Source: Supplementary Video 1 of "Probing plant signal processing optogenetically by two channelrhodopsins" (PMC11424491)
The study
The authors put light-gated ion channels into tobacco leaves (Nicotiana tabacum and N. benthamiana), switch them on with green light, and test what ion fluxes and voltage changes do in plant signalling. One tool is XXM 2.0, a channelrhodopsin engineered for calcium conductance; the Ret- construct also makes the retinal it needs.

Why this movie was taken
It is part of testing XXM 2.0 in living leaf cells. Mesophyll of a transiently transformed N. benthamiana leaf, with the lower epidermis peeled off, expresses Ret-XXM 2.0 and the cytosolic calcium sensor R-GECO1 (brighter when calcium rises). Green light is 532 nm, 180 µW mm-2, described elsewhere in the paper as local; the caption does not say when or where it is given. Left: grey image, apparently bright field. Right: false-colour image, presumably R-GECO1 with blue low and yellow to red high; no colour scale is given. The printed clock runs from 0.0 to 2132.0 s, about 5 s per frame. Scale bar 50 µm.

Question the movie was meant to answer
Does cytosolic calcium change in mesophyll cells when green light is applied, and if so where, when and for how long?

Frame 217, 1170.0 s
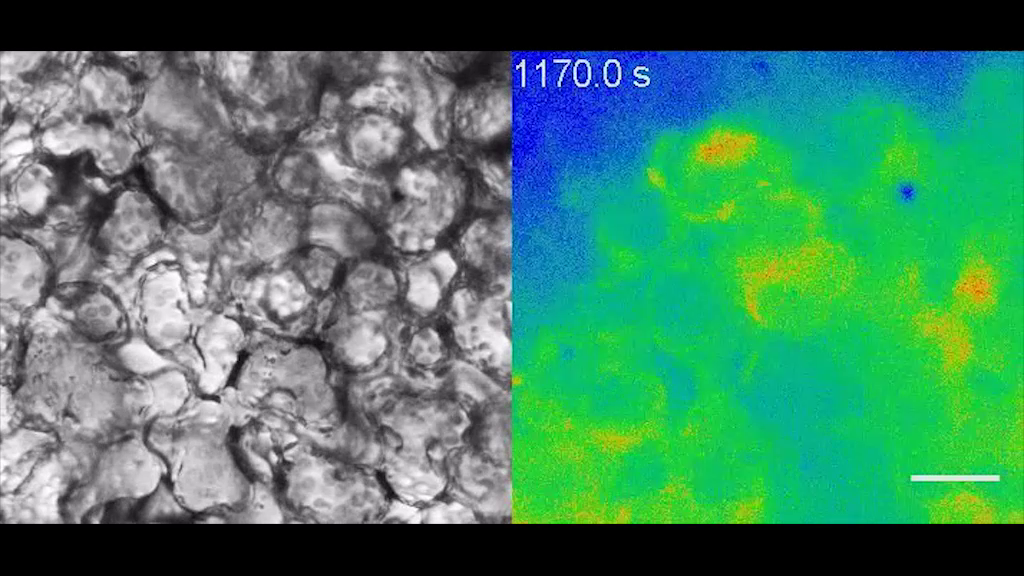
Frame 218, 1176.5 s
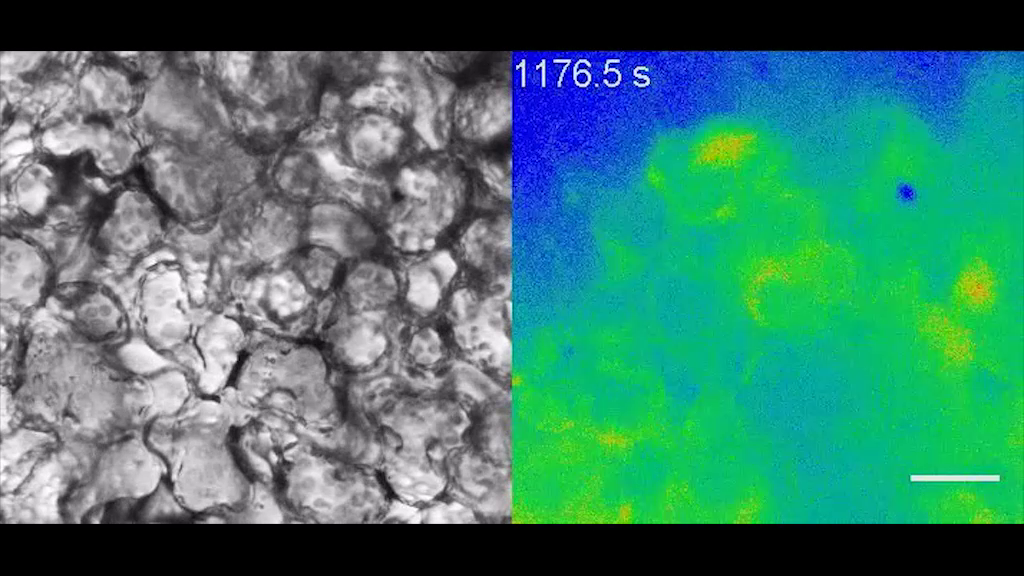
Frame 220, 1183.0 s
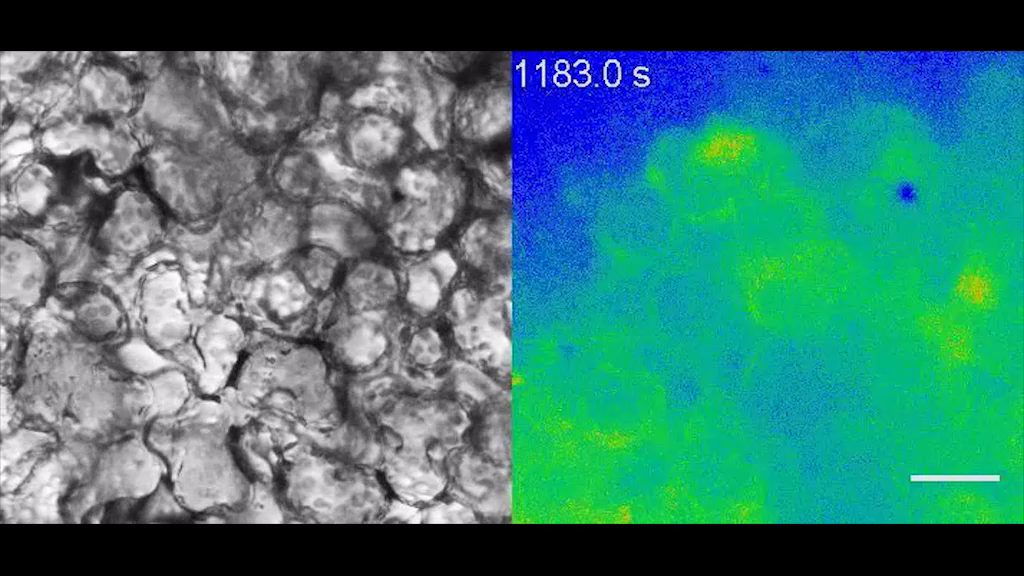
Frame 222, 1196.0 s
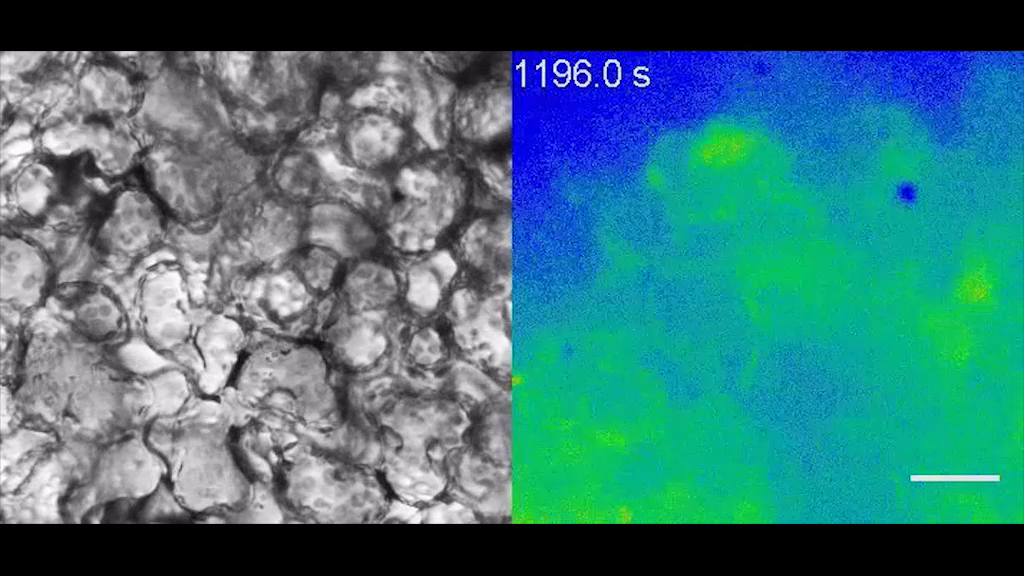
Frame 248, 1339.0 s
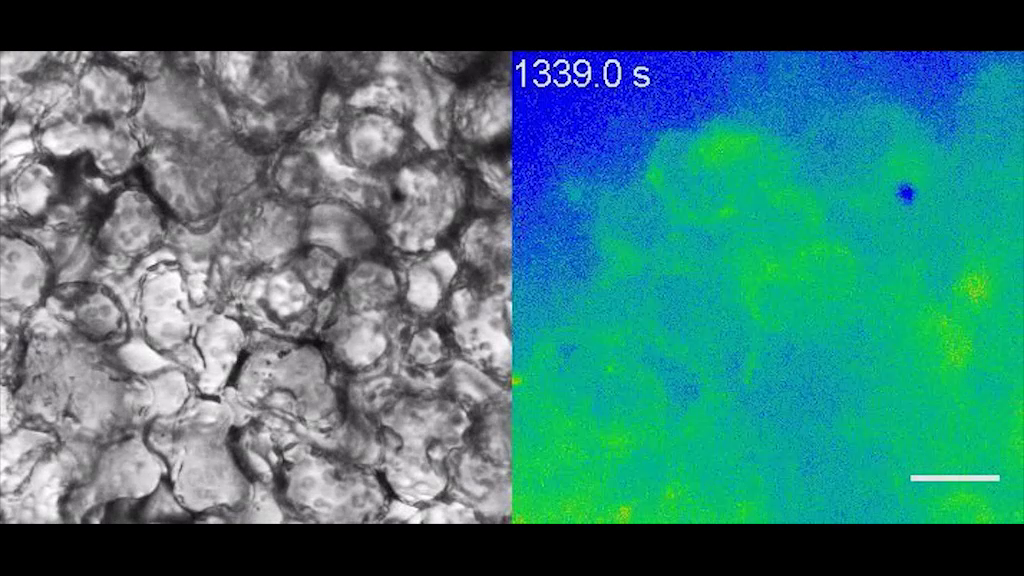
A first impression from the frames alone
R-GECO1 falls below its pre-light level after green light, then recovers over many minutes. Seen: after the green-light mark vanishes, the signal passes below its level just before the light within about 13 to 26 s, bottoms near 1215 to 1260 s, and climbs back over roughly seven to ten minutes with no new light mark. Full return argues against permanent bleaching as the main cause. The notes offer overshooting export, voltage-dependent leak or sensor dark states. Three further explanations (inference) deserve testing. First, the sensor's excitation light may hold a few XXM 2.0 channels open throughout; strong green light could desensitise them, so this imaging-driven leak disappears and returns only as the channel recovers. That would also explain the falling signal under light. Second, R-GECO1 is pH-sensitive and channelrhodopsins usually pass protons, so a slowly reversed cytosolic acidification could dim the sensor without low calcium. Third, 180 µW mm-2 at 532 nm is about 800 µmol photons m-2 s-1, enough to drive photosynthesis strongly. Chlorophyll fluorescence leaking into the channel could then dip through non-photochemical quenching and recover over minutes, or photosynthesis-linked ion fluxes could shift calcium or pH. If the dip is real calcium, the cells keep a minutes-long memory of a calcium load.

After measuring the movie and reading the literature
Calcium signal dips after light; controls dip too
After the green light goes off, the calcium sensor in these leaf cells dims below its starting level for several minutes, but the paper's own figure shows that leaves without the light-gated channel dip about as far on average, so the dip cannot be credited to the calcium load.

First, what could not be tested: the cause. There is one movie, from one field, and no control movie, sensor-free leaf or photosynthesis block to measure. The one within-movie test of a calcium-dependent memory came out against it.

What is seen is clear. When green light stops, the sensor passes below its pre-light level within 13 s of the first dark frame, bottoms near 1229 s and returns at about 1500 s. All 3,249 of 3,249 tissue blocks dip, and 3,232 later exceed their starting level. Blocks are not independent cells, because stray light spreads the signal. The untransformed colours agree, and the bright field stays still and sharp. Most tissue is back four to seven minutes after light-off, somewhat sooner than the first reader thought.

The best control is already printed. Fig. 1i plots this experiment, with stills from this field. Leaves carrying R-GECO1 without XXM 2.0 also sink under green light, step down at light-off to about 12,450 grey values, and recover in about three minutes; the XXM mean bottoms at about 12,480 (eye readings of two means). By the reader's own refutation test, the calcium-load reading therefore fails as the main account. The imaging-leak idea fails too: the channel-free control dips, and 570 nm light barely moves voltage in XXM cells. XXM-carried protons fit poorly, since the pH sensor rises after a brief light-off drop.

The reader's third idea, an ordinary light response of a green leaf, survives best. Whether it is pH, calcium, chlorophyll leakage or slow sensor photophysics is untested. A pH sensor without XXM does drop at light-off, in another species and weaker light. Published dark-induced calcium changes are rises, which leans me towards pH. Fast photoswitching decays in about a second and was avoided by timing.

Several results go against a tidy story. No block falls below baseline during light, unlike the control, though channel calcium may hide this. The dip is absent in N. tabacum under weak light and small in protoplasts. Raw dip depth follows the calcium rise, as a memory would predict, but after background subtraction it follows brightness better. The XXM mean recovers about 1.5 min later and overshoots, so a small channel-linked part remains possible.

The text never mentions the dip, but the figure shows it with its control. This is a true observation, already plotted, and a caution about baselines rather than a finding.

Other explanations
1. Overactive calcium export after a load (real memory): about 20% as main cause. For: dip depth follows calcium rise at block level (r = 0.77; rank partial given baseline 0.81); XXM mean recovers later than control. Against: the control mean dips about as far without a load; Fig. 2b XXM leaves stay about +150 after light; short pulses in ED Fig. 3h show no clear undershoot beyond drift. After removing local background the dip follows brightness better than rise (partial 0.45 vs 0.24), so sensor amount may explain the map.
2. Imaging light holds XXM open, then it desensitises: about 3%. Against: the channel-free control dips; a 50 ms 570 nm pulse gives about 2 mV in XXM cells.
3. XXM-carried protons: about 5%. For: XXM/pHuji falls briefly at light-on. Against: after a brief light-off drop it rises for minutes, the wrong sign. Different species and light.
4. Chlorophyll leak with non-photochemical quenching: about 15%, inside the best explanation. For: needs no XXM; minutes-long. Against: 624/20 nm filter. My earlier spatial argument against it did not survive background subtraction. No sensor-free leaf is shown.
5. R-GECO1 photoswitching: about 5%, inside the best explanation. Half-lives 0.56-0.94 s in vitro, and light ended >1 s before exposure; slower bleaching that partly recovers in darkness is reported, so not fully excluded.
6. Permanent bleaching, focus, drift: rejected by recovery above baseline and stable bright field. The remaining 2% is anything else.

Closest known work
PMC11424491 (opened): nearest; same field and same dip plotted with a channel-free control that dips about as far. Left over: nothing in the observation is new; only the later recovery and overshoot of the XXM mean are unexplained, and both are plotted.
PMC7028143 (opened, passages): darkness changes cytosolic calcium in green Arabidopsis tissue, reduced by DCMU. Same: a light-off response without optogenetics. Differs: a RISE, measured by aequorin.
PMC3586699 (opened, passages): R-GECO1 photoactivation and reversible bleaching; asks for channelrhodopsin-free controls. Differs: photoactivation decays in about 1 s.
PMC5853299 (abstract only): calcium-dependent regulation of the pump ACA8; possible basis for strong export, no dip in the abstract.
PMC12504666 (abstract only): XXM 2.0 in megakaryocytes; no leaf.

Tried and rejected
Duplicate frames, drift, sharpness, brightness and display steps do not explain the dip. The dark spot and blue corner cannot serve as controls because they carry stray light. Two arguments I first used were tested and dropped: that dip depth follows calcium rise rather than brightness (reversed after local background subtraction), and that high-rise tissue recovers later (gone after controlling for baseline and dip depth). An attempt at that test failed on a syntax error. Figure files were not on disk, so Fig. 1i was read by eye. Searches found no paper reporting a minutes-long R-GECO1 dip after light-off in mesophyll; they match titles and abstracts only, so this is weak evidence.

